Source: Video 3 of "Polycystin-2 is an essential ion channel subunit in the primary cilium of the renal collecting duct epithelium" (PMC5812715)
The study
The authors use patch-clamp recording to ask where polycystin-2, a protein linked to polycystic kidney disease, works as an ion channel. They record separately from the membrane of the primary cilium and from the plasma membrane of the cell body, in mouse kidney collecting duct cells and in human HEK-293 cells.

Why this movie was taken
It documents the recording arrangement in a living HEK-293 cell stably overexpressing human polycystin-2 with GFP at its C-terminus. GFP reports where the tagged protein is; DIC (transmitted light) shows the cell and the glass electrode. Both are in greyscale in a single panel, with the light in use printed at lower left ("GFP", "DIC + GFP"). The caption identifies the patch electrode (left) and the primary cilium (lower left). During the movie the operator moves the electrode along the y-axis and adjusts the focal plane. Frame interval and elapsed time are not given. Scale bar 5 µm.

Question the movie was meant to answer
Which part of the cell is the electrode sealed to, as judged by what moves when the electrode is moved?

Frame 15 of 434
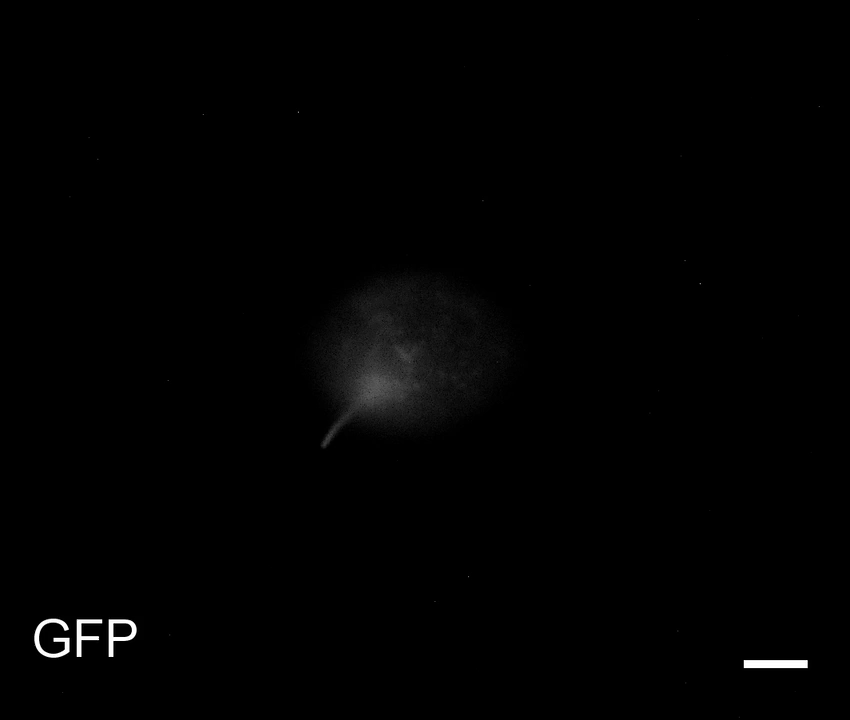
This HEK-293 cell carries a single primary cilium, a thin membrane-covered projection built on a microtubule axoneme that grows from a basal body. Its membrane is continuous with the plasma membrane, but in other work a transition zone at the base restricts exchange, so the two can hold different channels. Polycystin-2 is a cation channel subunit, made in the ER and delivered in part to the cilium. Which membrane it conducts in is the study's question, and it can be answered only if the experimenter knows which membrane the pipette has sealed to. Pulling on the electrode tests that, because the sealed part should follow it.

Here polycystin-2-GFP fills a slightly curved cilium roughly 5 µm long, which projects freely past the edge of the cell body. The tagged protein is also in the cell body, as a dim, blurred haze with a brighter patch beside the ciliary base. That patch is probably ER or Golgi pools, perhaps with blur from the cilium's lower part. Fluorescence alone cannot separate internal membranes from cell surface, nor show that the channels are open. The glass electrode is invisible without DIC, so this frame does not yet show where it is sealed.

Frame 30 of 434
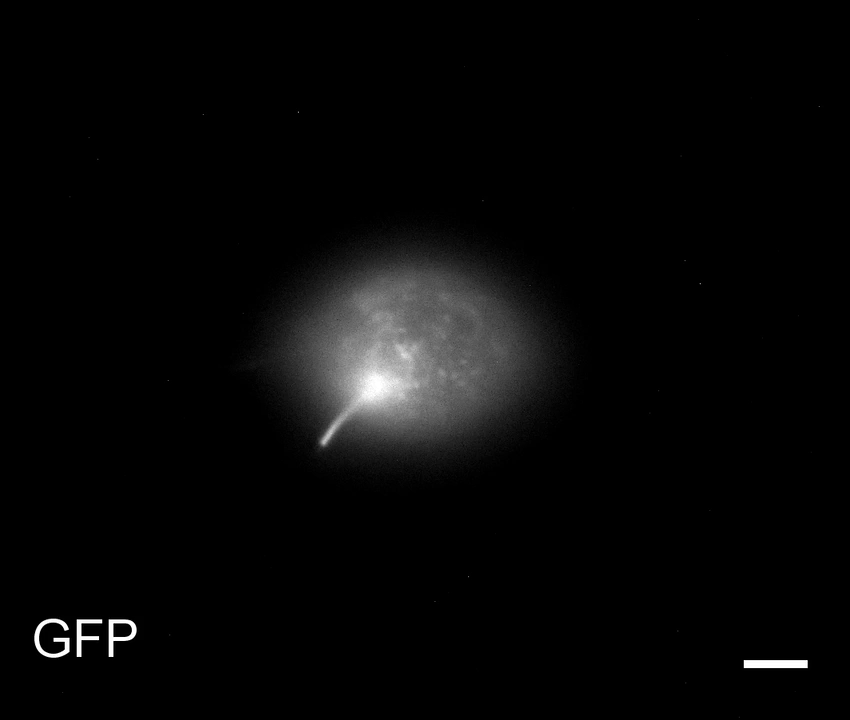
The cell's distribution of polycystin-2 has not visibly changed. GFP rises everywhere in a single step, about fourfold to fivefold in the cilium and cell body, far too abruptly and widely for new synthesis or delivery, so it most likely reflects stronger excitation or longer exposure.

The extra signal shows that the cell holds much of its polycystin-2 inside: puncta and short, irregular patches now stand out around a darker area, probably the nucleus. These are consistent with ER, Golgi or vesicles, which fits the membrane-protein route described earlier, although no organelle marker confirms it. The brightest pool still sits at the ciliary base, where trafficking membranes often gather in other cells, but blur and near-saturation there prevent a firm reading. The cilium is far thinner than the cell body yet outshines most of it, so the tagged protein is probably concentrated there.

The cilium keeps its curve. Its tip and the internal puncta sit 0.1–0.15 µm away from the side bearing the cilium compared with before, all by about the same amount, so the cell body has shifted slightly as a whole and the cilium has not been pulled separately. The seal remains untested.

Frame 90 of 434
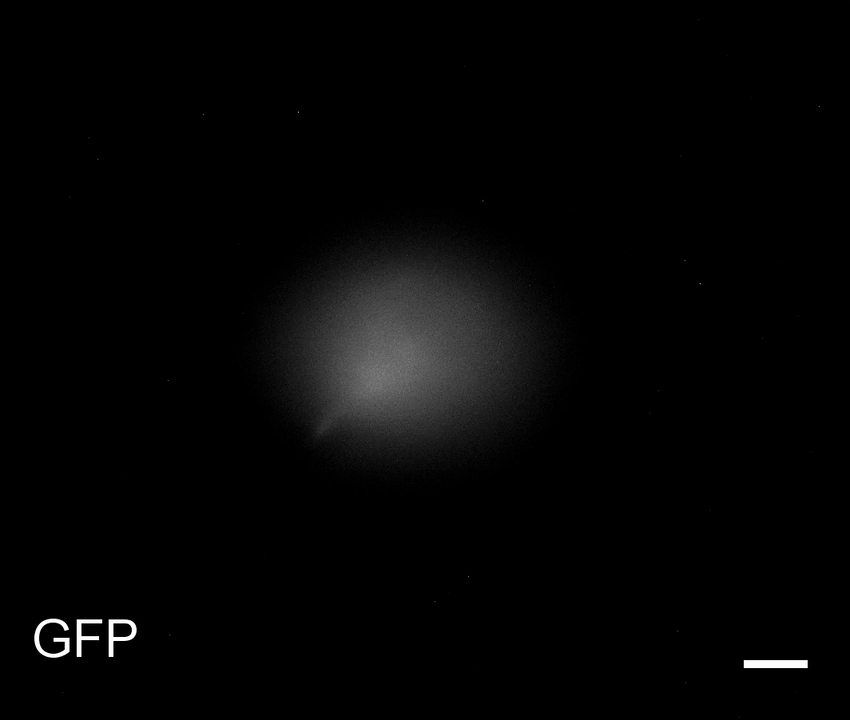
The cell is being shifted unevenly, most on its electrode side. Over several steps the cilium's tip moves about 0.7 µm, mainly along the y-axis away from the side on which it projects, and the shaft loses some of its curve. A faint strand on the cell's electrode side moves about 0.5 µm the same way, a punctum in mid-cell about 0.35 µm, and puncta over the far side of the nucleus only about 0.2 µm. Because cell-body landmarks move too, the cilium is not being pulled alone. Stage drift should move everything equally, so the falling gradient fits better with a pipette on the cell body tugging its near side against attachments farther away, with the cilium carried along. Cell creep, bath flow or changing focus could add to shifts this small, and the electrode is still unseen, so this is a good hint, not yet a test.

Polycystin-2-GFP then dims abruptly everywhere, and puncta and cilium blur together. That fits refocusing with weaker illumination, not loss of protein; bleaching would not erase sharp detail.

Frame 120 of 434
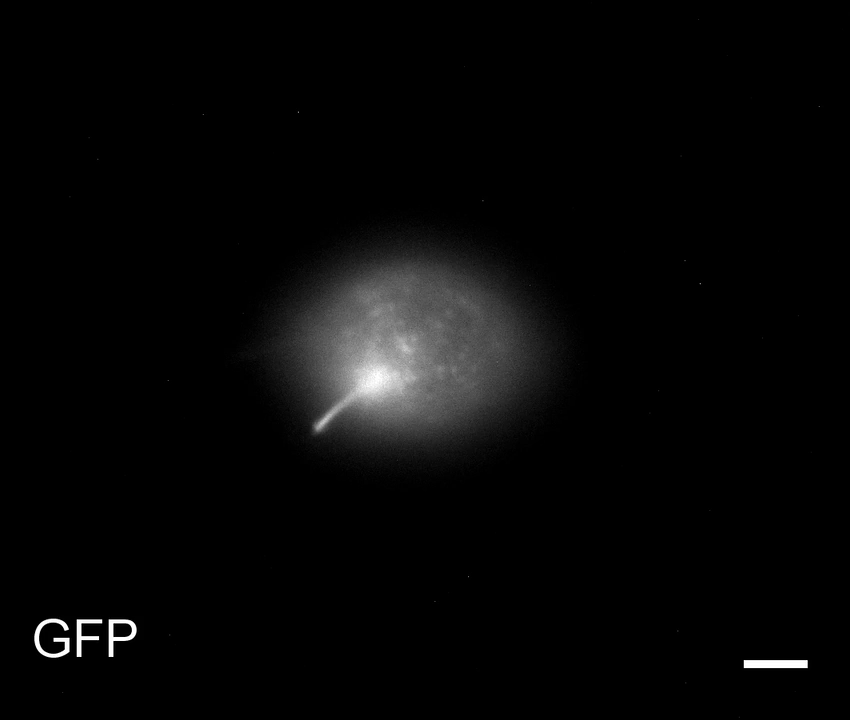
The cell has kept the arrangement of its polycystin-2. When focus returns, the cilium, the brightest pool at its base and the scattered internal puncta reappear in the same pattern, which supports the earlier reading that the dimming was optical. Bleaching or removal of the protein would not reverse this way.

The cilium sharpens together with the puncta, and much of its length is clear at once. It therefore probably lies nearly level, extending sideways from the cell at about the depth of those membranes. That orientation would make any sideways bending easy to see.

The uneven shift has meanwhile continued in the same direction. Compared with just before the blur, the ciliary tip is about 0.4 µm farther along, the faint strand about 0.3 µm, the mid-cell punctum about 0.25 µm and puncta over the far side of the nucleus about 0.2 µm. The shaft is still gently curved and leaves the cell from the same bright pool, so it travels with the cell body and also swings a little. The strand could be membrane held by the pipette, light scattered by its glass, or an ordinary cell process, so the site of the seal remains undecided.

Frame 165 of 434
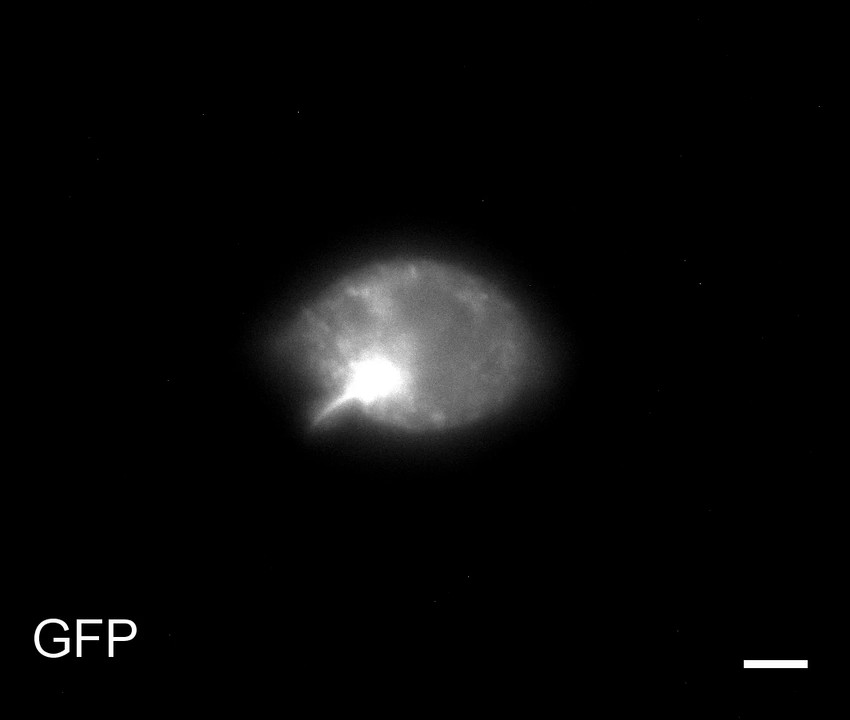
The cell keeps shifting while focus passes to a deeper level and brings its interior into view. Before the puncta blur, the ciliary tip has moved another 0.4 µm or so away from the side on which it projects, and the internal puncta 0.1–0.2 µm the same way. Cilium and cell body still move together, the cilium farther, so nothing suggests that the cilium alone is being pulled.

The cell outline then sharpens around a large, smooth, dim region, almost certainly the nucleus, with polycystin-2-GFP in irregular patches around it, as expected for ER. The pool at the ciliary base becomes larger and brighter here, so it is mainly a real internal store beside the nucleus. In other cells the centrosome and Golgi often lie there, though saturation hides its structure.

The cilium and scattered puncta blur together, placing both near one face of the cell, probably the bath-facing one. The shaft stays clearer near its base than at its tip, so it tilts more than I suggested earlier.

No bright continuous line marks the cell edge, so surface polycystin-2 may be sparse, but widefield haze could hide it.

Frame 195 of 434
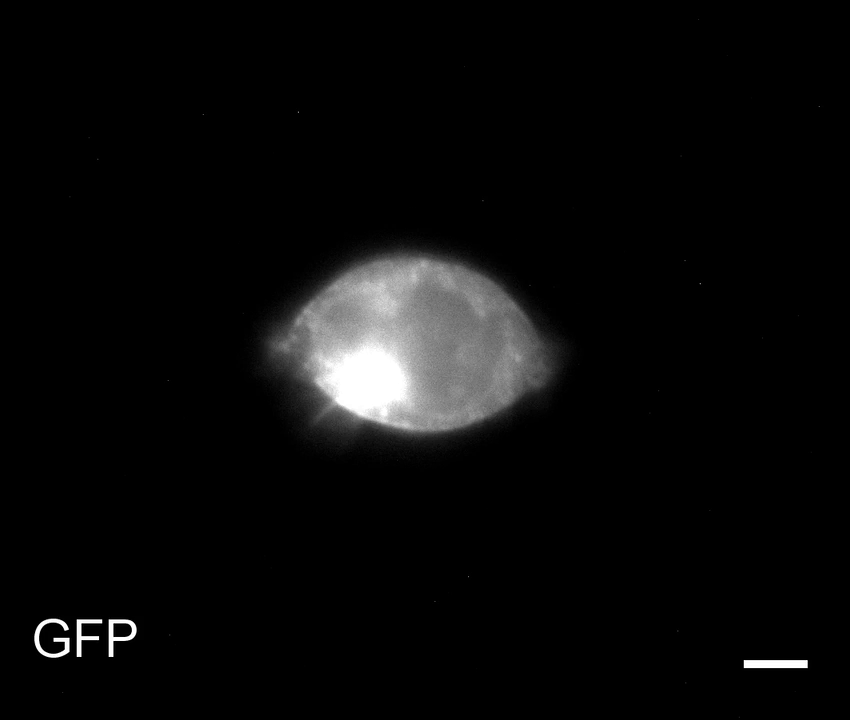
The cell has not visibly moved. Focus has passed to its wider middle, where the side membrane stands nearly upright and is seen edge-on. A thin, nearly continuous rim of polycystin-2-GFP now traces much of the cell edge, so my earlier suggestion of sparse surface protein was premature. The rim could be plasma membrane or ER lying just beneath it, which this light cannot separate, and neither reading shows that channels conduct there.

The pool near the ciliary base spreads into a saturated mass about 6 µm across, partly from glare. It is probably crowded ER or Golgi, swollen by overexpression, beside the smooth, dim nucleus.

The cilium fades to a faint streak with its tip in place, confirming that it lies on the bath side of this plane. A broad extension containing puncta comes into focus on the electrode side, and a similar one appears at the opposite end, so both are probably ordinary cell processes gripping the dish. The thin strand seen on the electrode side at the higher focus is no longer evident, so it is probably a separate structure lying above this process. The seal remains untested.

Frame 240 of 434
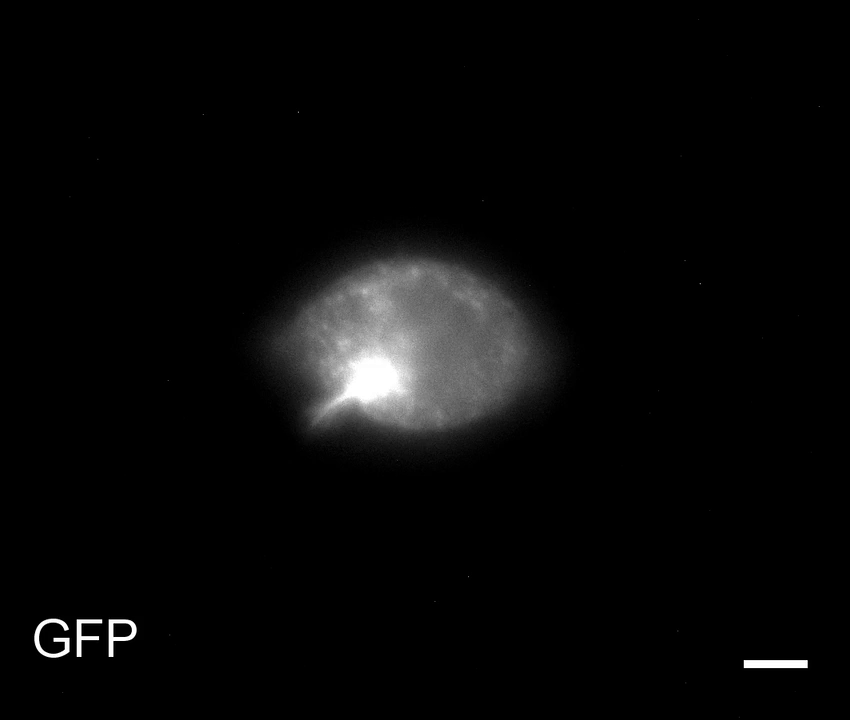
The cell holds still while focus dips slightly nearer the dish, then returns past its middle toward the bath-facing side, so the new detail is about architecture. The two end processes are clearest in the deeper view, together with faint patches across the nuclear region that are probably ER beneath the nucleus. Both processes fade with the polycystin-2-GFP rim on the way up, which supports the reading that they are low, dish-gripping extensions.

The cilium now regains its full curved shaft, with its base running into the upper part of the perinuclear pool. Polycystin-2 is therefore stored close beneath the base, well placed for delivery, though no transport is visible. The pool's saturated area shrinks to about 4 µm, so its bulk probably lies deeper.

The ciliary tip stays where the faint streak ended, and the cell outline barely shifts. Neither membrane has been visibly pulled, and the seal remains untested.

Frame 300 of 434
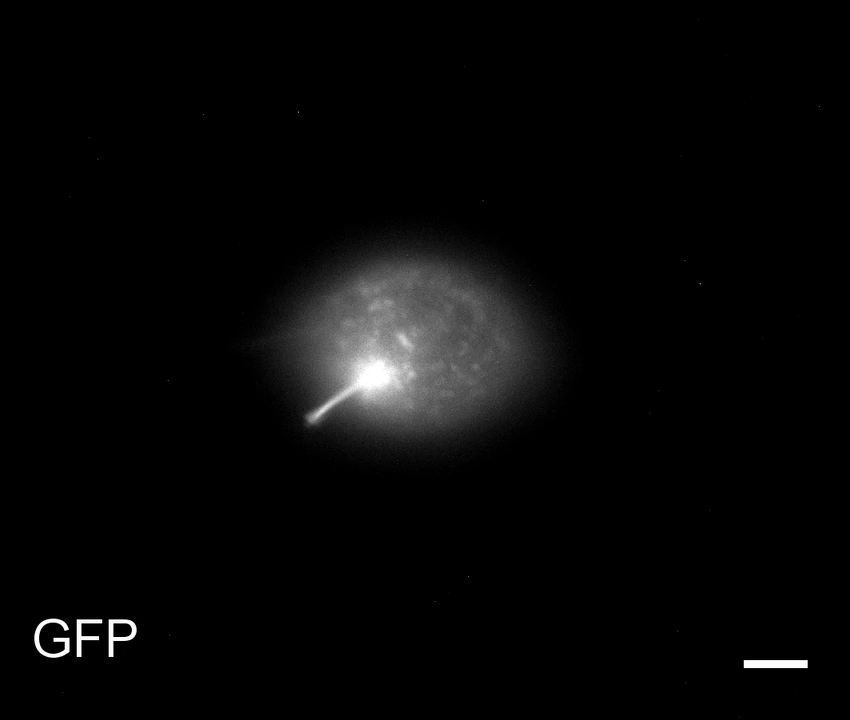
The cell holds still while focus settles on its bath-facing face, where the cilium emerges. Puncta and short rods of polycystin-2-GFP now cover the region over the nucleus, consistent with ER or vesicles near the upper surface. Once in focus they keep their pattern, so no transport is evident. The saturated pool shrinks to about 2.5 µm, supporting the view that most of it lies deeper.

With this face sharp again, the cell can be compared with its position before the deep view. The ciliary tip and the mid-cell puncta sit 0.2–0.3 µm farther along the y-axis, in the same direction as the earlier shift, while puncta over the far side of the nucleus have moved about 0.1 µm. The uneven shift therefore went a little further and has now almost stopped.

The cilium looks straighter than in the first frames and is now swung toward the electrode side. The cell body has turned only slightly, so the shaft may also have pivoted or bent at its base, though refocusing alters its projected shape. Its tip looks slightly swollen, perhaps extra membrane or leftover blur.

The faint strand on the electrode side returns only at this higher level, which separates it from the low process beneath. It could be raised membrane or GFP light scattered by the unseen glass. The seal remains untested.

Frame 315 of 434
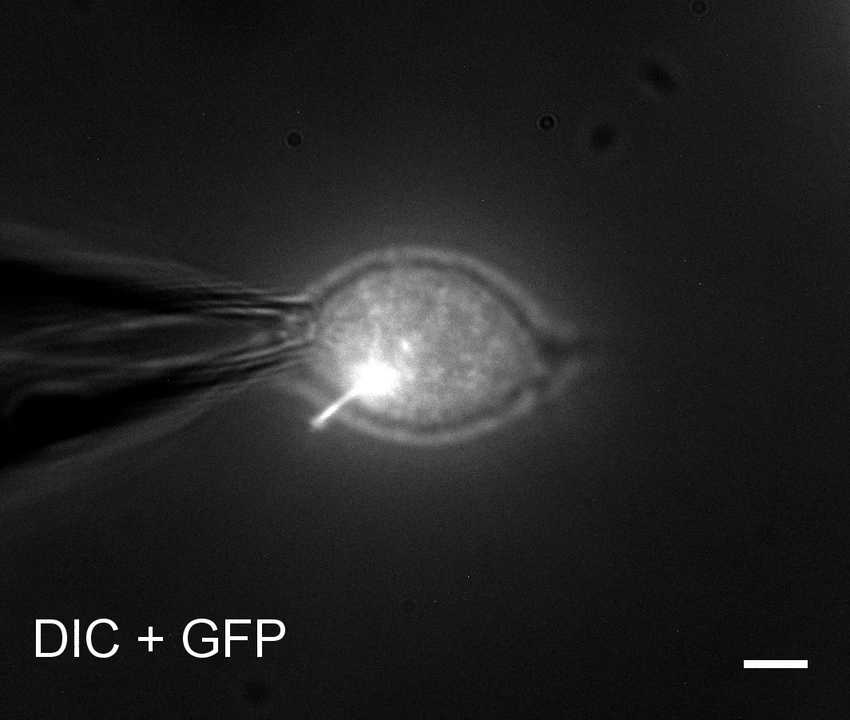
The recording pipette has met the plasma membrane of the cell body, not the cilium. Transmitted light now reveals the glass, its narrow mouth abutting the cell's tapered end about 6 µm from the nearest part of the cilium. The polycystin-2-rich shaft crosses the cell outline and ends freely in the bath. Currents recorded through this pipette would therefore come from cell-body membrane, although contact alone does not prove a tight seal.

Fine texture inside the mouth may be membrane drawn in by suction. The faint GFP strand seen earlier lies within the outline of the pipette, so it could be aspirated membrane, light scattered by the glass or a process beneath it. In each of the first two cases its earlier movement would have tracked the electrode. The opposite process is confirmed as a real cell extension.

The ciliary tip shifts by about 0.5 µm, and internal puncta by 0.3–0.4 µm along the y-axis, back toward the side bearing the cilium. Puncta far from the pipette move at least as much as those nearer it, unlike the earlier graded shift, so this step owes more to the change of optics than to towing.

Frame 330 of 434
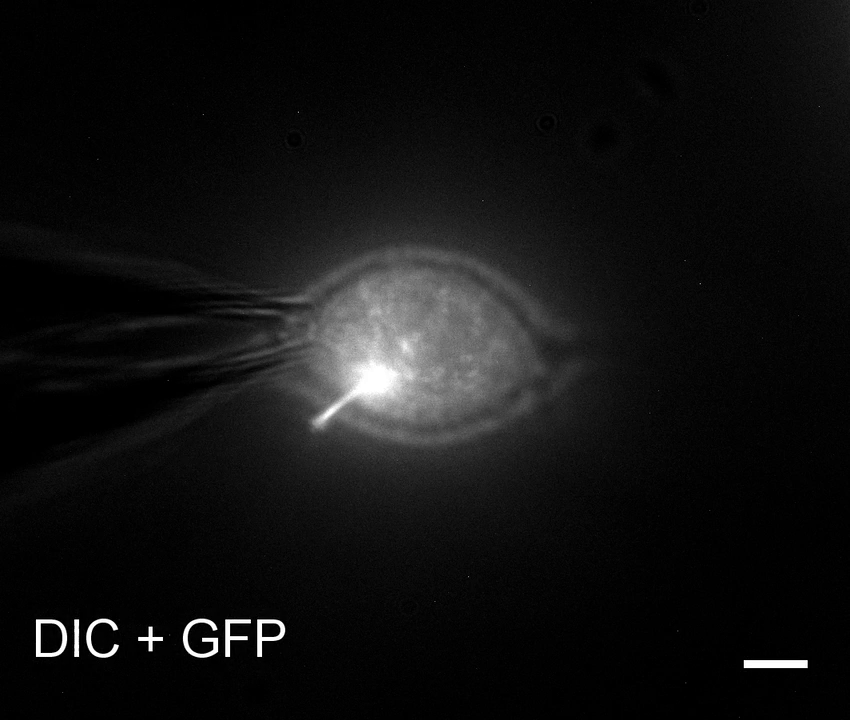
The cell and pipette hold still, so the contact between them persists without a new mechanical test. The pipette mouth still meets the tapered end of the cell body, and the ciliary base, shaft and tip keep their positions, with the tip free in the bath. The small shift noted earlier does not continue. That leaves the change of optics as at least as good an explanation as towing.

The transmitted light is now weaker, which helps separate the two signals. Polycystin-2-GFP in the cilium and the basal pool stays bright, and puncta over the nucleus stand out more, whereas the texture inside the mouth dims along with the glass edges. That texture is therefore mostly refractive, not a strong store of polycystin-2-GFP. It could still be aspirated membrane carrying little tagged protein, or simply the optics of the glass tip. Whether the cell body follows the electrode remains to be shown.

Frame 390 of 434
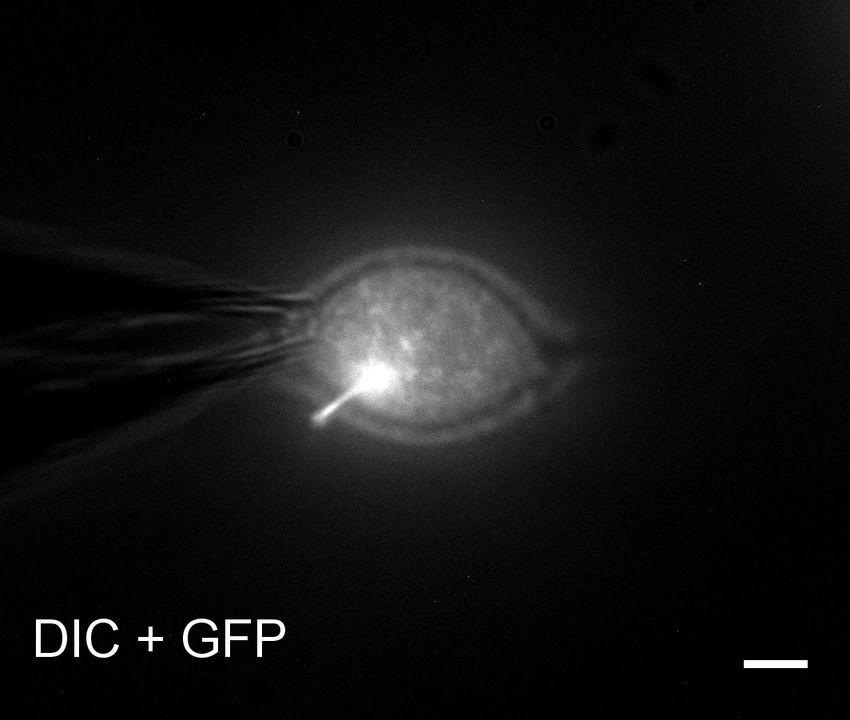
The cell body follows the electrode. The pipette first edges about 0.1 µm along the y-axis toward the side bearing the cilium, then swings back by nearly 0.4 µm the other way. The cell reverses with it, and the response weakens with distance from the glass: over the return swing the ciliary tip moves about 0.3 µm, a punctum in mid-cell about 0.2 µm, the cell's upper and lower outlines about 0.1 µm, and the process at the opposite end hardly at all.

That gradient, reversing together with the glass, is what a pipette gripping the near plasma membrane should produce in a cell still anchored at its far end. Stage drift or a change of optics should have moved the far process equally. The cilium touches no visible glass and keeps its length and nearly straight shape, so it is probably carried by the membrane and cortex at its base. If it were the sealed part, it should bend toward the pipette while the cell body stayed behind.

Polycystin-2-GFP keeps its pattern throughout. The pull is only a few tenths of a micrometre, and it shows mechanical attachment to the cell body, not how electrically tight the seal is.

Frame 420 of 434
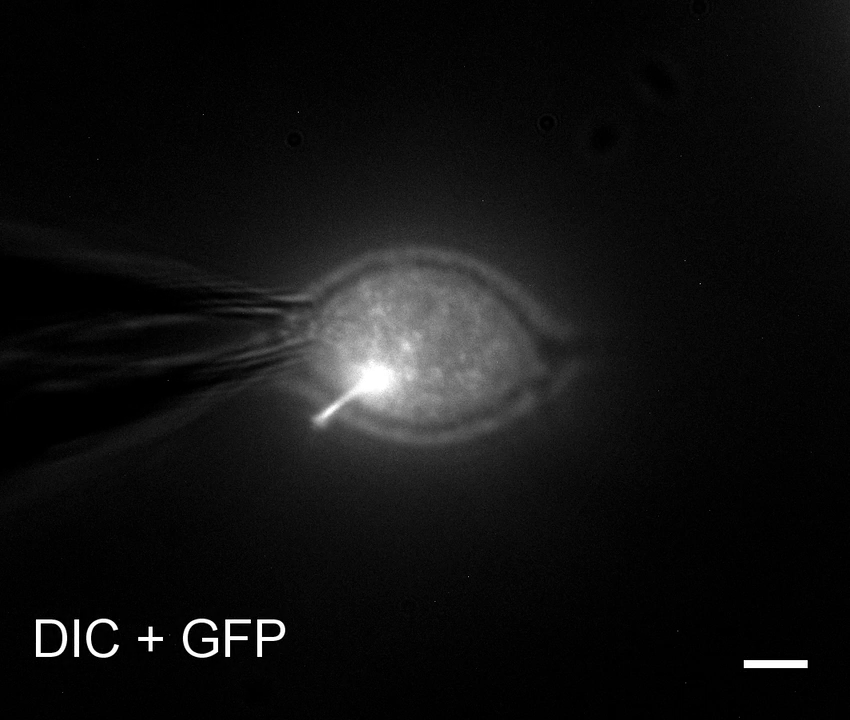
The pipette drifts part of the way back, and the cell again goes with it. The glass returns about 0.13 µm along the y-axis toward the side bearing the cilium, the mid-cell punctum and the ciliary tip about 0.1 µm, the cell's upper and lower outlines 0.03–0.04 µm, and the far process about 0.01–0.02 µm. These movements are tiny, but they repeat the earlier order, with the response falling away from the pipette mouth, so the attachment is still carrying a small load. The cell body neither slips away from the mouth nor visibly stretches toward it, as expected if the membrane there stays held.

The cilium still ends freely in the bath and keeps its nearly straight shape, with no bending toward the glass, which continues to argue against the pipette gripping the cilium. Polycystin-2-GFP keeps its pattern in the shaft, the basal pool and the puncta, so there is no visible traffic between them. The arrangement is that of a cell-body recording: both the place where the glass touches and the way the cell follows it point to the plasma membrane.

